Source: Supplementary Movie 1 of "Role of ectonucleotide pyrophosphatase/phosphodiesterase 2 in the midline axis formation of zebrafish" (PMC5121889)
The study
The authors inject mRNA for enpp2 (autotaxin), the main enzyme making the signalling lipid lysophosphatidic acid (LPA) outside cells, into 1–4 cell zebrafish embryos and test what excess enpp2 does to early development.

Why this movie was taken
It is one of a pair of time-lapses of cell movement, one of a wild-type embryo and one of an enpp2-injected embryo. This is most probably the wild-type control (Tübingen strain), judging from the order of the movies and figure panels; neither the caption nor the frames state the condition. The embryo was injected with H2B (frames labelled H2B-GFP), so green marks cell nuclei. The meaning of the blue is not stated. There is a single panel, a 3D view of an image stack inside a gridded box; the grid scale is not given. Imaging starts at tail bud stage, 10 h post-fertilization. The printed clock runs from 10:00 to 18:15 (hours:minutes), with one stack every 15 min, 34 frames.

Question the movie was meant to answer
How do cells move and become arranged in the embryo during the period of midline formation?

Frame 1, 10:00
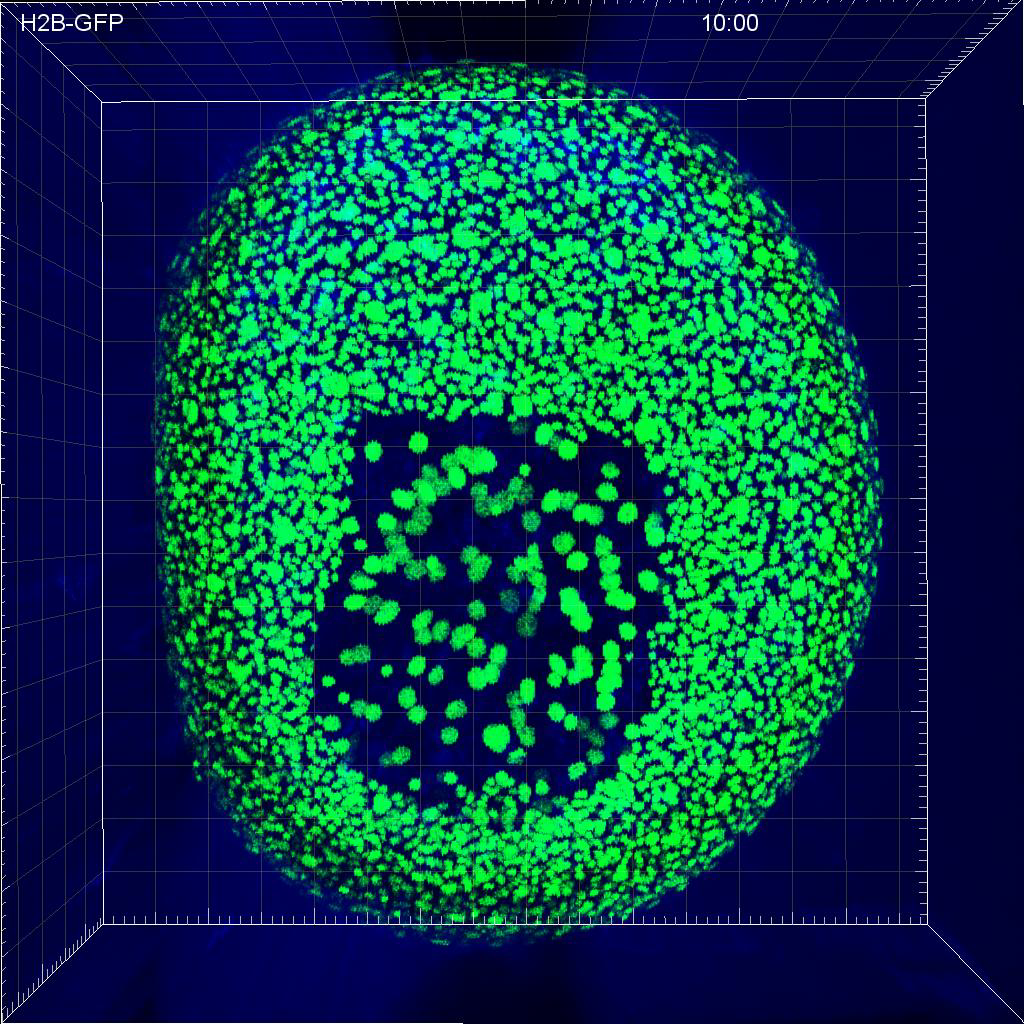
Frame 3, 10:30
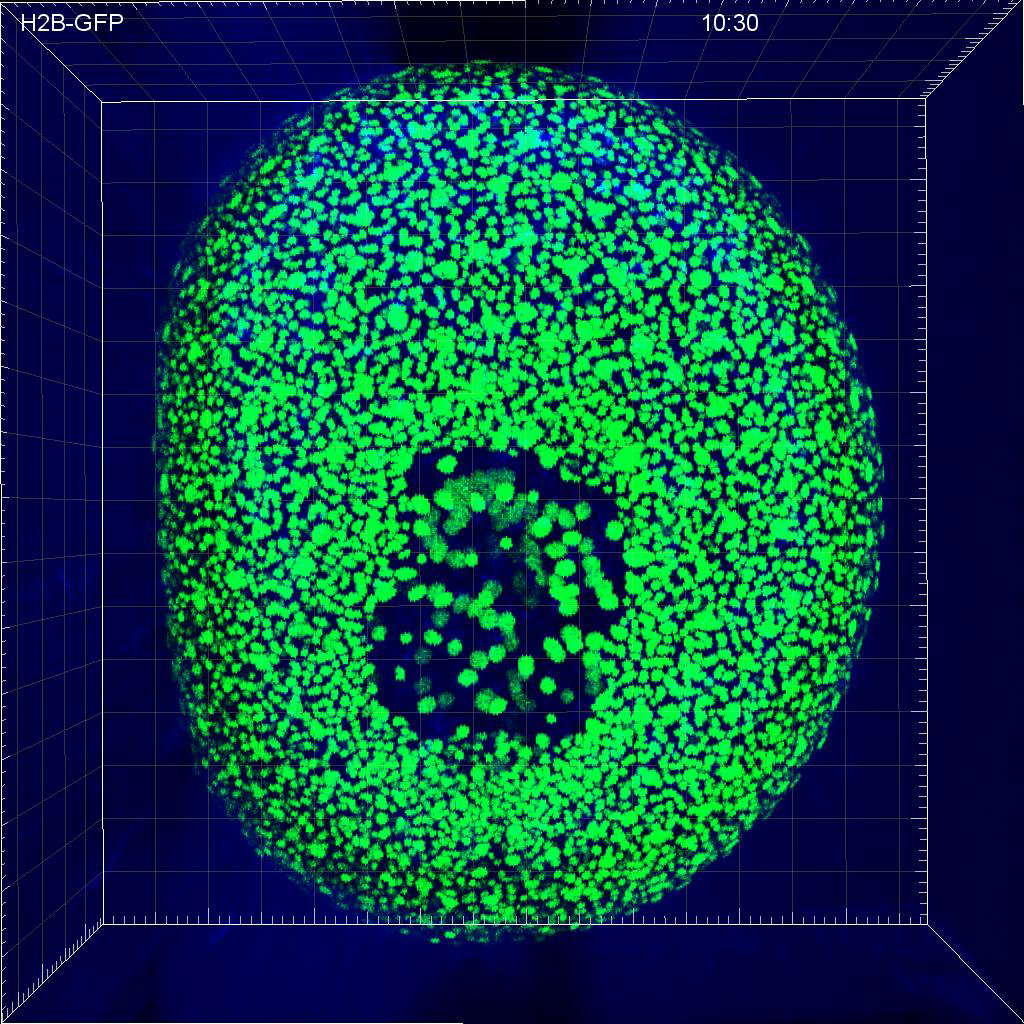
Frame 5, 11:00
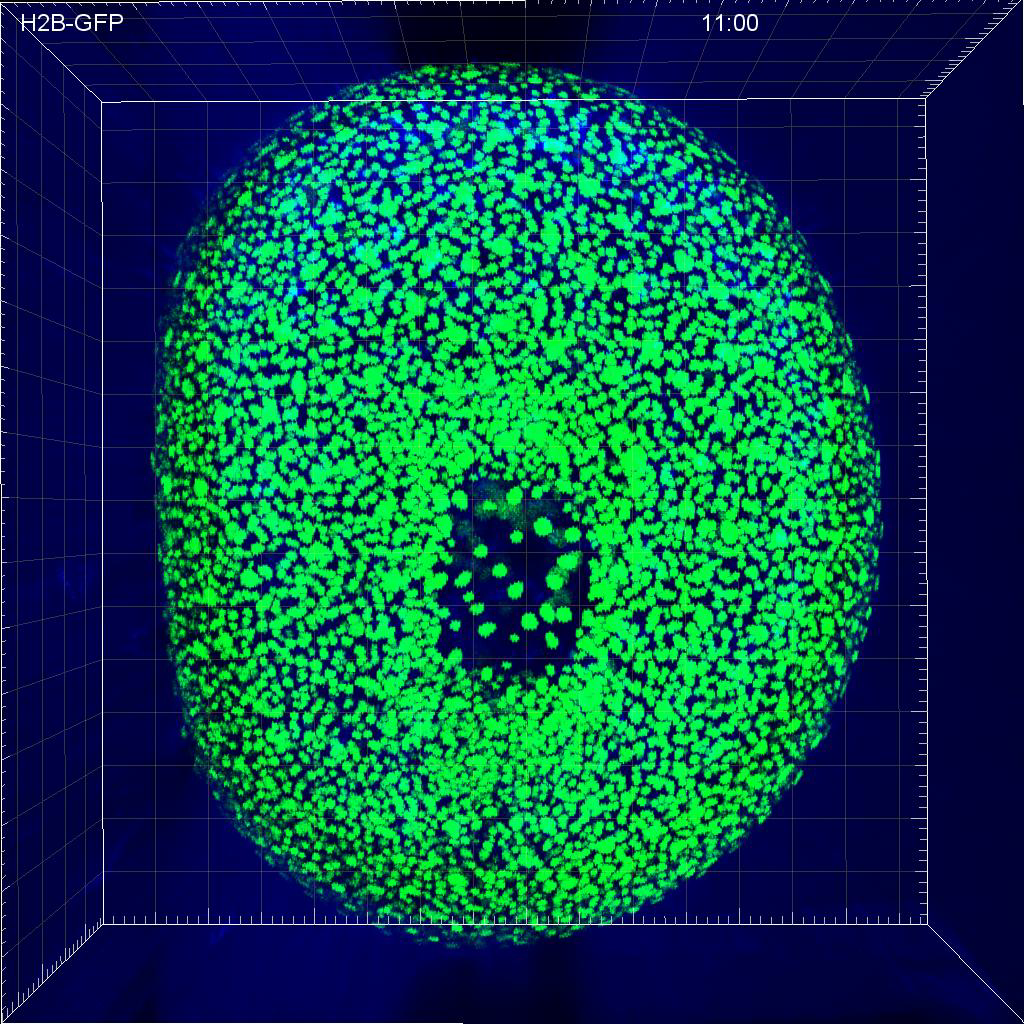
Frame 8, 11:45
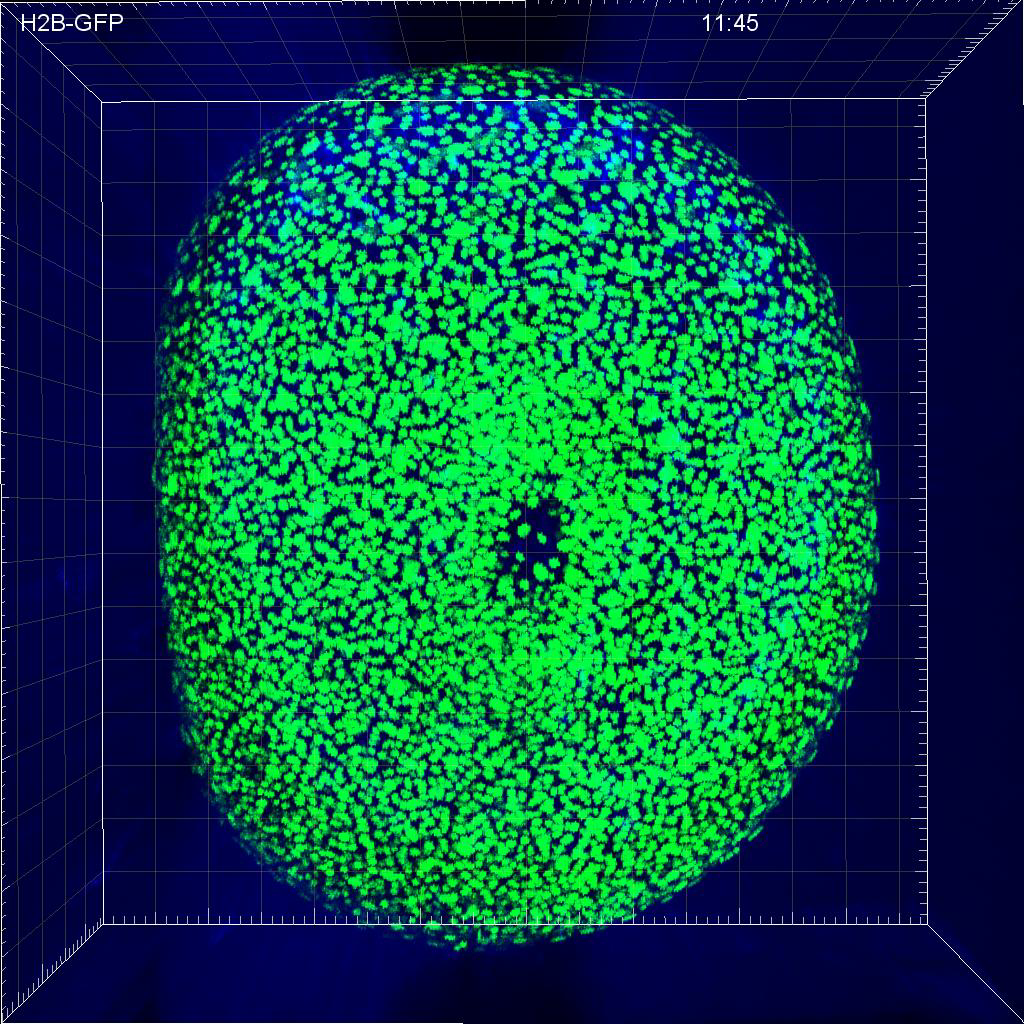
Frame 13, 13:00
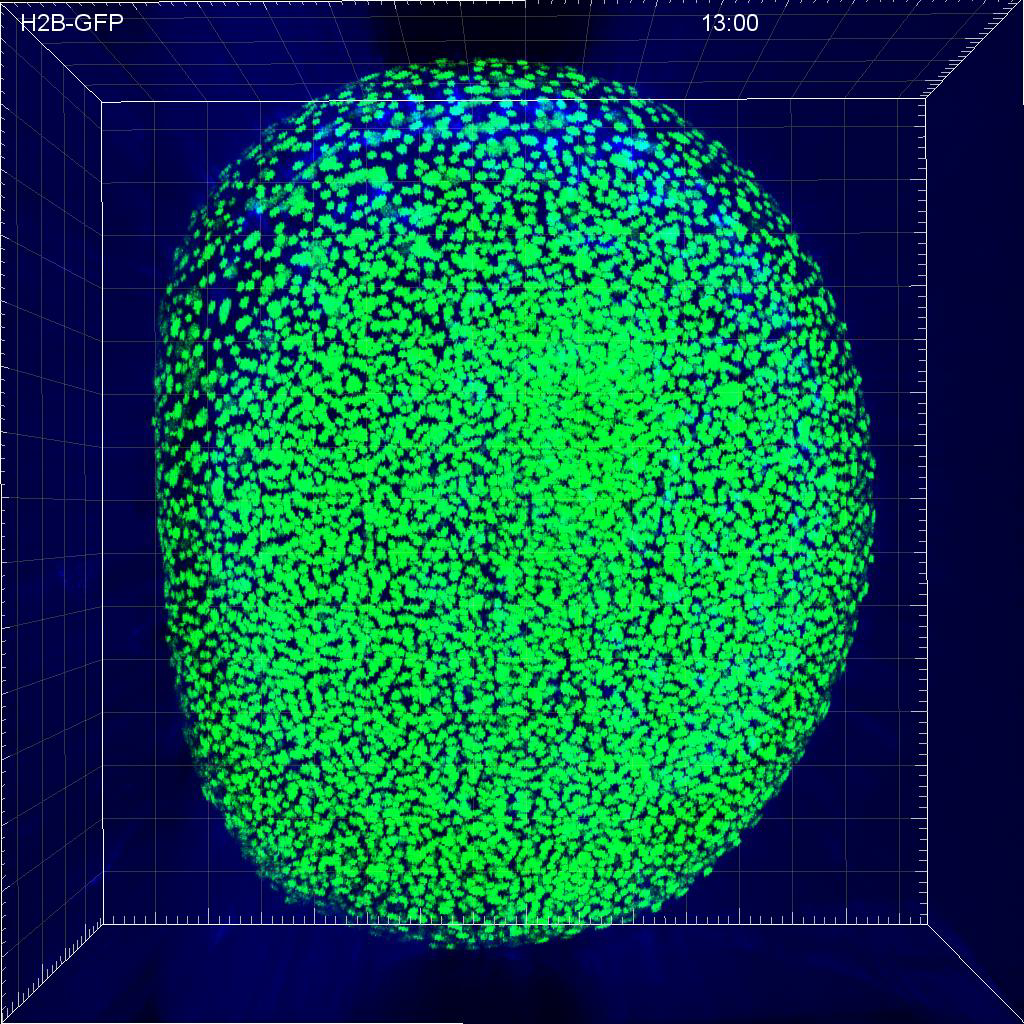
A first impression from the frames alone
The surface layer may already be continuous while deep cells lag far behind, so the delay may be specific to deep cells. Seen: at 10:00 the dense nuclei leave a gap nearly half the embryo's width. Sharp, spaced nuclei already occupy it. From about 11:00 these change position little and keep their spacing until the dense margin reaches them; one remains visible at 12:00. Known: in normal zebrafish epiboly the enveloping-layer margin leads the deep cells only modestly, and a deep-cell lag beneath an advancing enveloping layer is a recognised phenotype when adhesion is reduced. Inference: if the sharp nuclei are enveloping layer, this embryo may not be simply slow. Its deep cells may be uncoupled from an enveloping layer that has already closed. Handling, temperature, H2B injection or an unstated condition could cause this. At 10:00 the sharp nuclei may still be mixed with yolk syncytial nuclei.

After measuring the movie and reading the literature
Surface skin closes before deep cells, probably normally
In one fish embryo the nuclei inside the shrinking hole look like a mixed population at first and like a clean, evenly spaced surface sheet only once the hole is small, so the movie gives no good evidence that the deep cells were abnormally left behind, although it cannot rule it out.

The test that would settle this, separating the layers in depth, cannot be run on projected frames, so what follows is one embryo and partly inference.

During epiboly the enveloping layer (EVL), the deep cells beneath it and the yolk syncytial nuclei all move toward the vegetal pole. The first reader took sparse nuclei inside the closing ring for an EVL already complete at 10:00, with deep cells abnormally delayed.

Seen: the gap is populated from frame 1, but its contents change. In frames 1-3, 68 of 101, 64 of 82 and 38 of 50 nuclei touch a neighbour, the amount expected from random overlap; several are dim. At frame 6 only 1 of 14 touches, far below random, and none is dim. Nuclei resembling those of frame 6 make up 40 of 101 at frame 1 and 9 of 32 in the core, at about a fifth of the frame 6 density. The simplest reading is a mixture first, with an even EVL-like sheet clear only by frames 5-6.

Against this: random overlap could also come from a closed EVL lying over yolk nuclei. My touching measure fails its control at a lenient threshold: in the enpp2 movie the flank (24 of 40) equals the gap (20 of 40), separating only at a strict one. Empty holes are larger at frames 1 and 3 than at frame 6, but hardly so at frame 2. Published controls at 6-8 hpf keep yolk nuclei with the margin. I therefore hold the leading account at about 65%. The claim that nuclei hold their positions is not established; tracking was near chance.

Is the lead abnormal? Wild-type embryos show EVL at 89% and deep cells at 83% of the axis, about 10 degrees by my conversion. Closure at frames 5-6 would be 12-10 degrees, ordinary. Closure by frame 1 would be 28 degrees, and by frames 3-4, 16-19; neither is excluded.

Lateness is also uncertain. Methods start imaging at tail bud, 10 hpf, yet frame 1 is about 94% epiboly on the axis. Fig. 3F labels a frame-7-like panel '1h TL (10hpf)', implying a 9 hpf start. The clock cannot establish delay.

EVL-deep separation is a published phenotype. The passages of the source paper that I read do not mention it here. Nothing new is established: the deep-cell-specific delay is not supported, and normal late epiboly is the most likely content.

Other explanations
(1) EVL closed at or before 10:00, deep cells uncoupled (first reader), about 12%. Lead would be about 28 degrees, near three times the benchmark. For: gap populated throughout; 9 f6-like nuclei in the core at f1; overlay on yolk nuclei could give the observed overlap. Against: core density of f6-like nuclei 2.4 against 12.8 per 10^4 px2, largest hole 47 against 28 px (EVL cell density may itself change); gap narrows every frame without a stall.
(2) EVL closed by f3-f4, a moderately large lead (16-19 degrees), about 13%. For: touching falls to 8/31 at f4 at the strict threshold. Against: 23/35 at the lenient one, and holes of 36-42 px at f3-f4.
(3) All sparse nuclei are yolk syncytial to the end, about 10%. For: control published nuclei are external to EVL at the margin; no layer marker. Against: even, non-touching pattern at f6 (1/14).
(4) Whole-embryo slowness from temperature, mounting or injection: can accompany any of these; closure near 12:15 is late only if the clock is literal.

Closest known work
Nearest: PMC2700972 (opened passages): wild-type EVL 89+/-4.7%, deep cells 83+/-3.1% (n=10), so a normal EVL lead, and deep-cell arrest when E-cadherin and EpCAM are reduced. Same: EVL ahead of deep cells. Differs: fixed, actin-stained, margins measured. Left as new by this movie: nothing established.
PMC3008747 (opened passages): cofilin knockdown, EVL 2-3 cell rows ahead of deep cells; controls synchronous. This is the phenotype class proposed by the reader.
PMC12132318 (opened passages): H2B/membrane time-lapse measuring EVL-deep separation in wild type and dachsous mutants; defines external yolk nuclei as uncovered by EVL or deep cells.
PMC12912265 (opened passages): wild-type yolk nuclei migrating vegetally.
PMC2783034 (opened passages): yolk nuclei with the margin in controls at 6-8 hpf, ahead of it after aplnra knockdown; counts against the yolk-nucleus reading if it held at later stages.
PMC7058935 (opened passages): yolk nuclei distribution disturbed in fak1a morphants; margin lead not addressed in passages read.

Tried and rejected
Automatic gap outlines missed the upper gap and failed after f8; replaced by hand-drawn polygons. Automatic silhouette captured the grid. Tracking near chance, so no individual fates claimed. Touching fraction as a layer identifier: failed its control at matched lenient threshold in movie 2 and in the main-movie flank, and equals random overlap in f1-f3, so it shows only that early nuclei are not one evenly spaced sheet in projection. Brightness as depth weakened by saturation.

